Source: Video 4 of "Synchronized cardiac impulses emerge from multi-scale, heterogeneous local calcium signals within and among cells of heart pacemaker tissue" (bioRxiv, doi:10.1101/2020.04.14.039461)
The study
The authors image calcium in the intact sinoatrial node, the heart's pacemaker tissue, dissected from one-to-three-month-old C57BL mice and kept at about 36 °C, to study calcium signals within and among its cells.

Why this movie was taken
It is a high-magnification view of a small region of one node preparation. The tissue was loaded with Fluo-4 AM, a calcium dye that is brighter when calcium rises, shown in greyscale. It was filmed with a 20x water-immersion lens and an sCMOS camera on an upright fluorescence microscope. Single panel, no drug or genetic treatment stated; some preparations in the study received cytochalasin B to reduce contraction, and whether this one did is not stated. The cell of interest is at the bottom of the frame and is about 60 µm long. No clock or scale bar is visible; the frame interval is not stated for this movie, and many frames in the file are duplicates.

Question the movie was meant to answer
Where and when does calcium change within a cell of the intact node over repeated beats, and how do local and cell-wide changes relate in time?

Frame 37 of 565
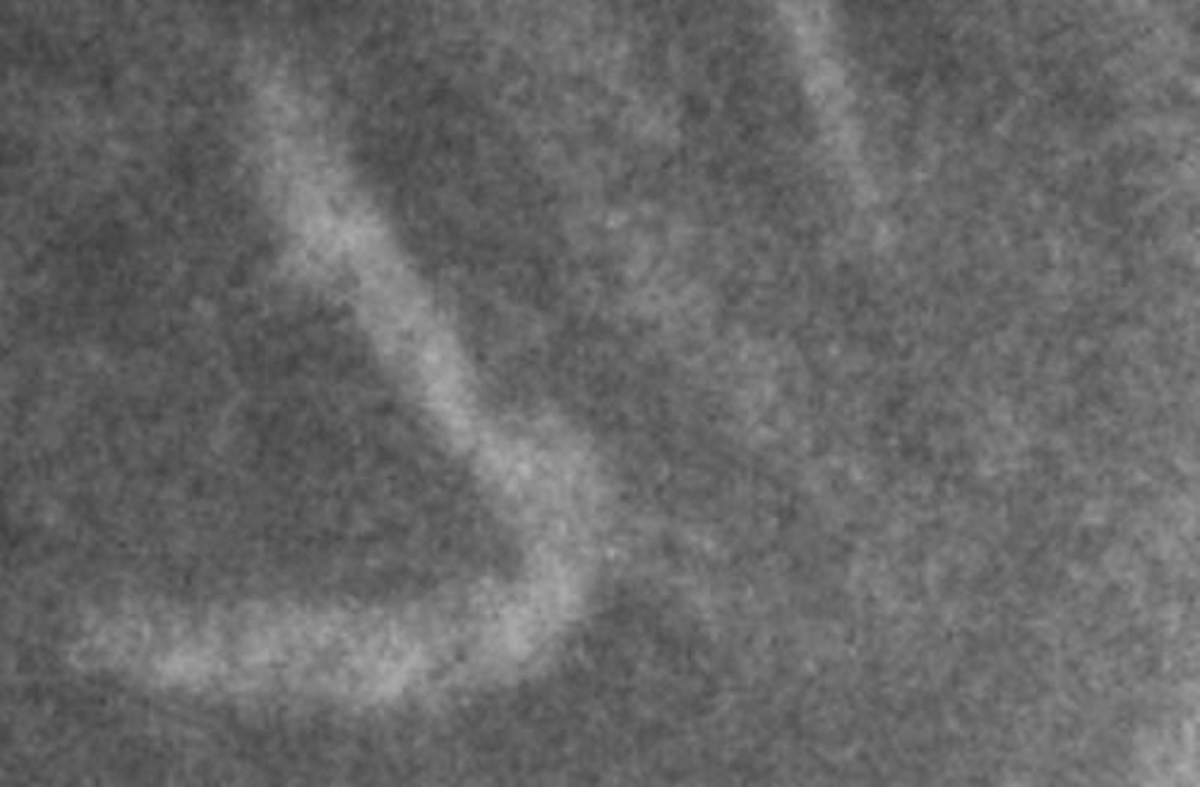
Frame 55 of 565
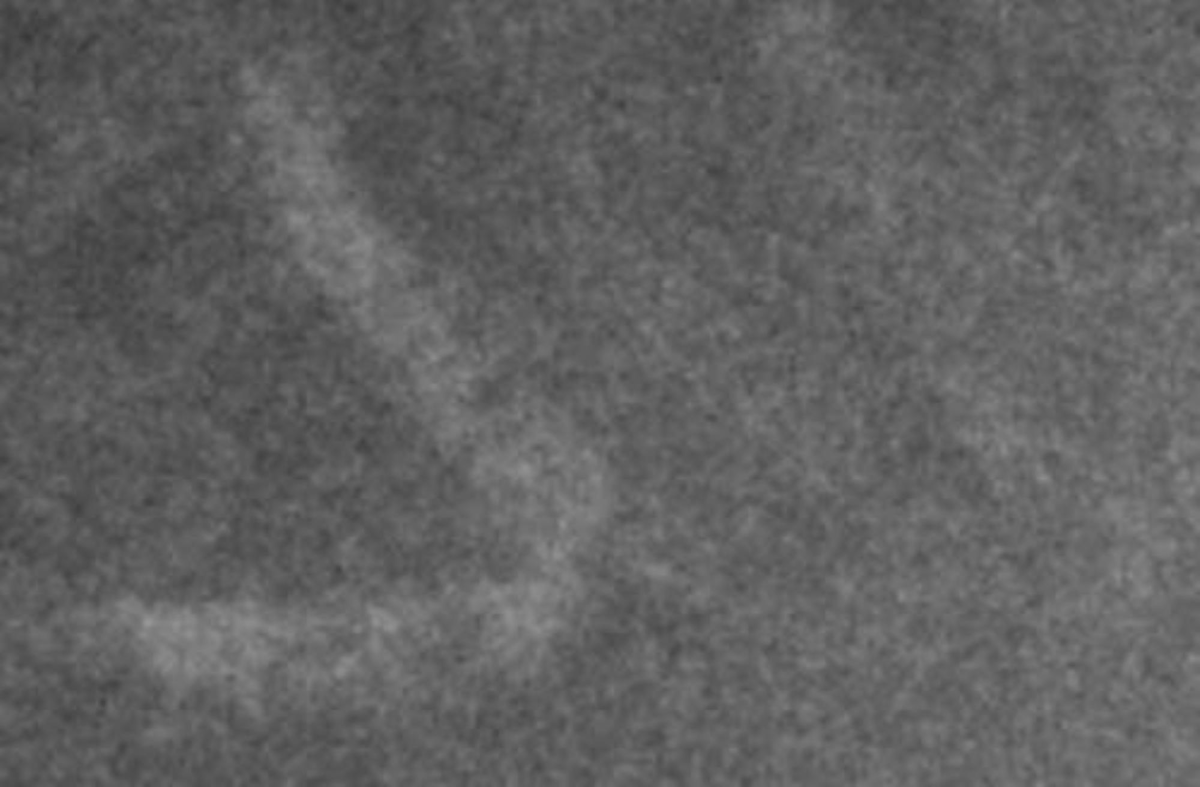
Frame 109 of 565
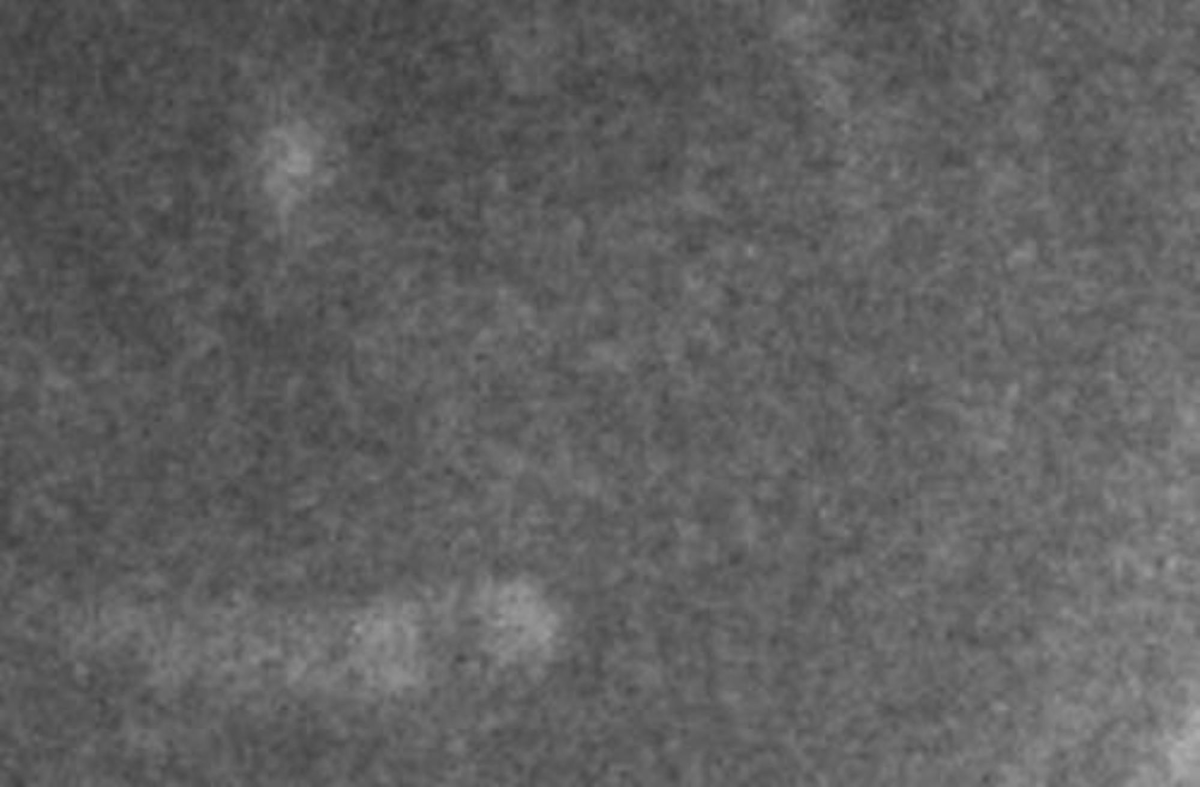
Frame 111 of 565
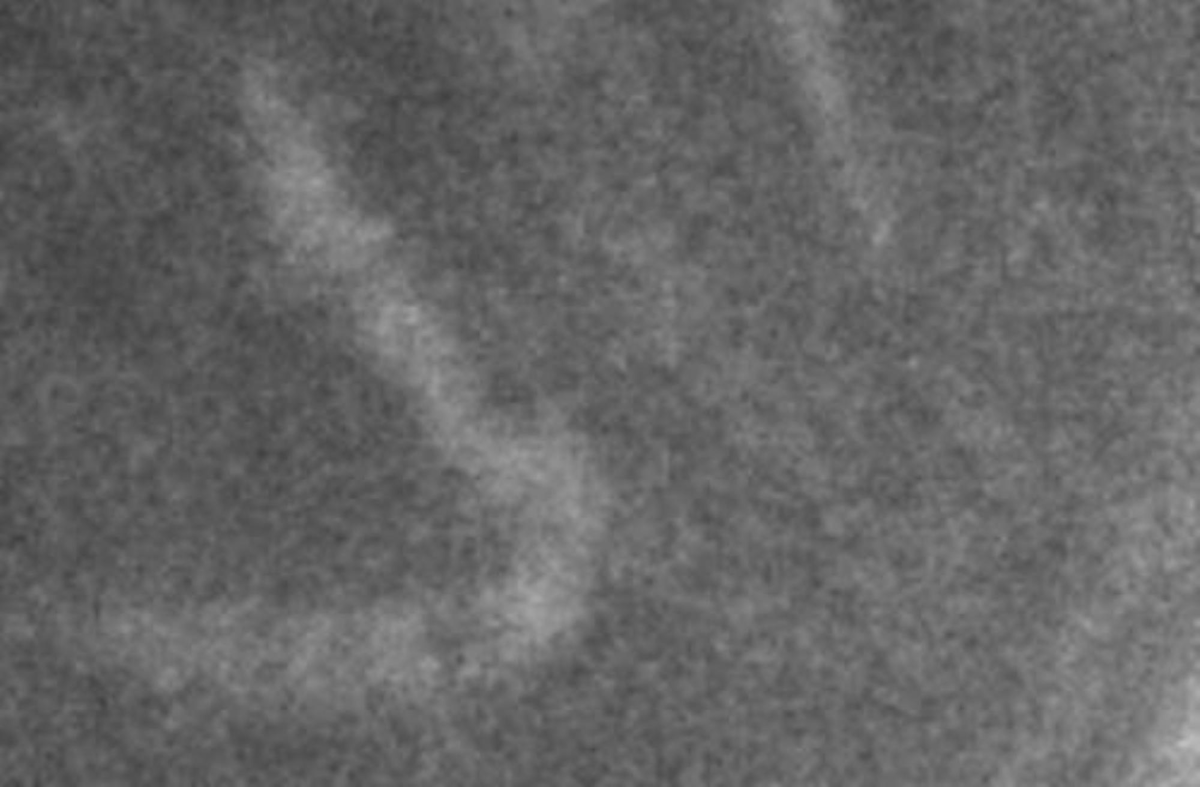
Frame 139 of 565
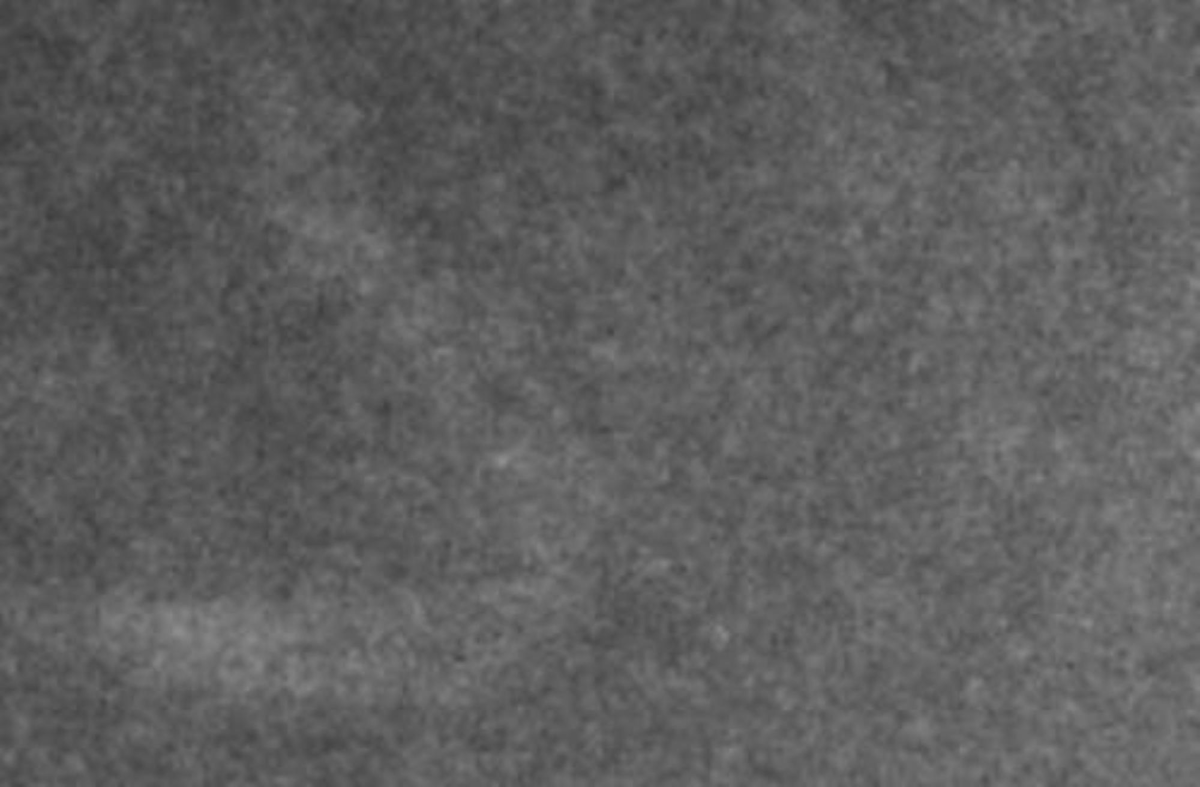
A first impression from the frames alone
The quiet time before local release restarts appears to track the length of that beat cycle. Frames: new release is clear by frame 81, about 46 frames after the beat, in a short cycle (75). A patch at 403 is strong by 419, 36-52 frames after the beat, in the shortest cycle (74). Release is visible at 339, 53 frames after, in a cycle of 81. It is only faint at 258 and 500, 58-59 frames after, in cycles of 86 and 84. It is still faint at 178, about 68 frames after, in the longest cycle (90). Once release is visible, the beat follows within roughly 20-40 frames. Most of the cycle-to-cycle variation may therefore lie in the quiet, refilling phase. Established: in isolated pacemaker cells, the local-release period correlates with cycle length. Inference: the same relation may hold beat by beat in one cell of the intact node, even though this cell does not measurably lead the shared upstroke. There are only six intervals and the sheets sample about every 16 frames, so this is a lead, not a result.

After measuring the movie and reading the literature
Later calcium release, longer beat in pacemaker tissue
In one cell of an intact mouse heart pacemaker, beats in which the cell waited longer before releasing calcium again tended to be longer; this was already known in isolated cells, and here it rests on six or seven beats of one cell and was not seen clearly in two other movies.

The tests that would show cause (voltage, pacing, drugs, many cycles and cells) cannot be run on these files, and the repeat in Videos 5 and 6 was not clear (0 of 2). What follows is an association in one cell.

The cell releases calcium locally during the pause between shared beats. The first reader suggested, from sparse frames, that the quiet time before release restarts tracks the length of that cycle. Measured at every frame, it does. The decoded file has no duplicate frames, and seven beats give six intervals of 75-90 frames. Onset, taken against a noise threshold after subtracting local background, comes 41-66 frames after the beat and correlates with cycle length at r=0.90 (exact p=0.001). Permuting 22 choices of threshold, smoothing and segment together gives p=0.0014 one-sided, 0.0056 two-sided. Background strips do not show it, nor does one later-starting release spot in the upper strand.

Several results cut against it. Steepest-slope timing gives only 0.55-0.57, not significant, and two of five cell segments are weak. The paper's Fig 5C line scan matches all six movie intervals in order (r=0.994) and holds one earlier beat. That cycle, read by eye, is the shortest at about 73 frames but has a middling latency of about 53; the six-cycle fit predicted 81. With it r is 0.80 (p=0.010), and 0.60 (p=0.065) without the longest cycle.

The stronger claims are narrower. The wait from onset to beat is not fixed (23-34 frames), and a frame of release delay goes with about 0.65 frame of beat delay. Latency does vary more than the remaining wait (SD 7.4 against 4.5), so the quiet phase carries more of the variation. Refilling was not measured.

The best explanation is ordinary entrainment, or a shared driver, of release and beat timing. A long early release may also delay the next one (r=0.80, p=0.058), but removing that effect leaves the main correlation at 0.90.

The relation is known. In isolated rabbit cells the mean release period predicts cycle length beat by beat (PMC3695077). In intact mouse node tissue release period and beat interval lengthen together under drugs (PMC10051777). The source paper displays the data in Fig 5C, but the text read reports only that release precedes each beat. The published journal version could not be opened. What is left is a small beat-by-beat example in intact tissue: one cell, seven cycles at most.

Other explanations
1) Chance in a short series, about 30%. For: 6-7 cycles, dependence on the longest cycle with n=7 (r=0.60, p=0.065), no clear repeat. Against: joint permutation p=0.0014-0.0056 for n=6.
The next two can hold together with a real association.
2) Common cause (tissue rate or membrane clock sets both), about 35%. For: the cell shares the tissue's upstroke; cannot be tested without voltage or pacing. Weakly against: an upper hot spot's latency does not follow CL (r=-0.12 to 0.01), but its onset is late, 5-30 frames before the beat, and one spot is thin evidence. 
3) Release restitution: a long early release delays the next one, about 30%. For: r(L, previous D)=0.80, p=0.058. Against as the sole account: r(L,CL) stays 0.90 after removing previous D, and r(CL, previous D)=0.58, p=0.23.
4) Part-whole coupling (L is part of CL): cannot alone give r(L,CL), because permutation supplies that null and the largest L (66) is below the smallest CL (75), so no shuffle is forbidden (inference). It does make r(L,D) uninformative.
5) Motion, focus or background swing, below 5%: background onset r=-0.67.

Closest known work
Nearest: PMC3695077 (opened). Isolated rabbit sinoatrial cells, 9 cells, 2D imaging; mean LCR period in a cycle, and time to the calcium nadir, predict that cycle's length beat by beat. Same relation; what is left here is mouse, intact tissue, first ensemble onset in one cell.
PMC10051777 (opened): intact mouse node tissue; LCR period and beat interval lengthen together under channel blockers. Same tissue; drug averages, not beat by beat in the passages read.
PMC5612473 (opened): guinea-pig and rabbit isolated cells; average LCR period and cycle length on one line.
Abstract only: PMC4062511 (calcium versus membrane clock variability), PMC3923067 (modelled cycle-length restitution). PMC9665107, the published version: not available. Searches: checks.

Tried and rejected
Duplicate-frame artefact: none in the decoded file. Background swing: no positive correlation of note. Choice of marker: 22 markers permuted jointly, p=0.0014 one-sided. Dependence on the 90-frame cycle: r=0.80 without it for six cycles but 0.60 (p=0.065) for seven, so not rejected. Transient decay time with L r=0.69, p=0.13; peak r=-0.01. Previous cycle length: r(L, previous CL)=-0.43, p=0.47, 0.16-0.19 with the extra beat. Fig 5C aligned without the one-beat offset: r=0.09 against 0.994 with it. My earlier wording that the onset-to-beat wait is shortest when onset is latest was wrong: the shortest (23) goes with a middling latency (52).

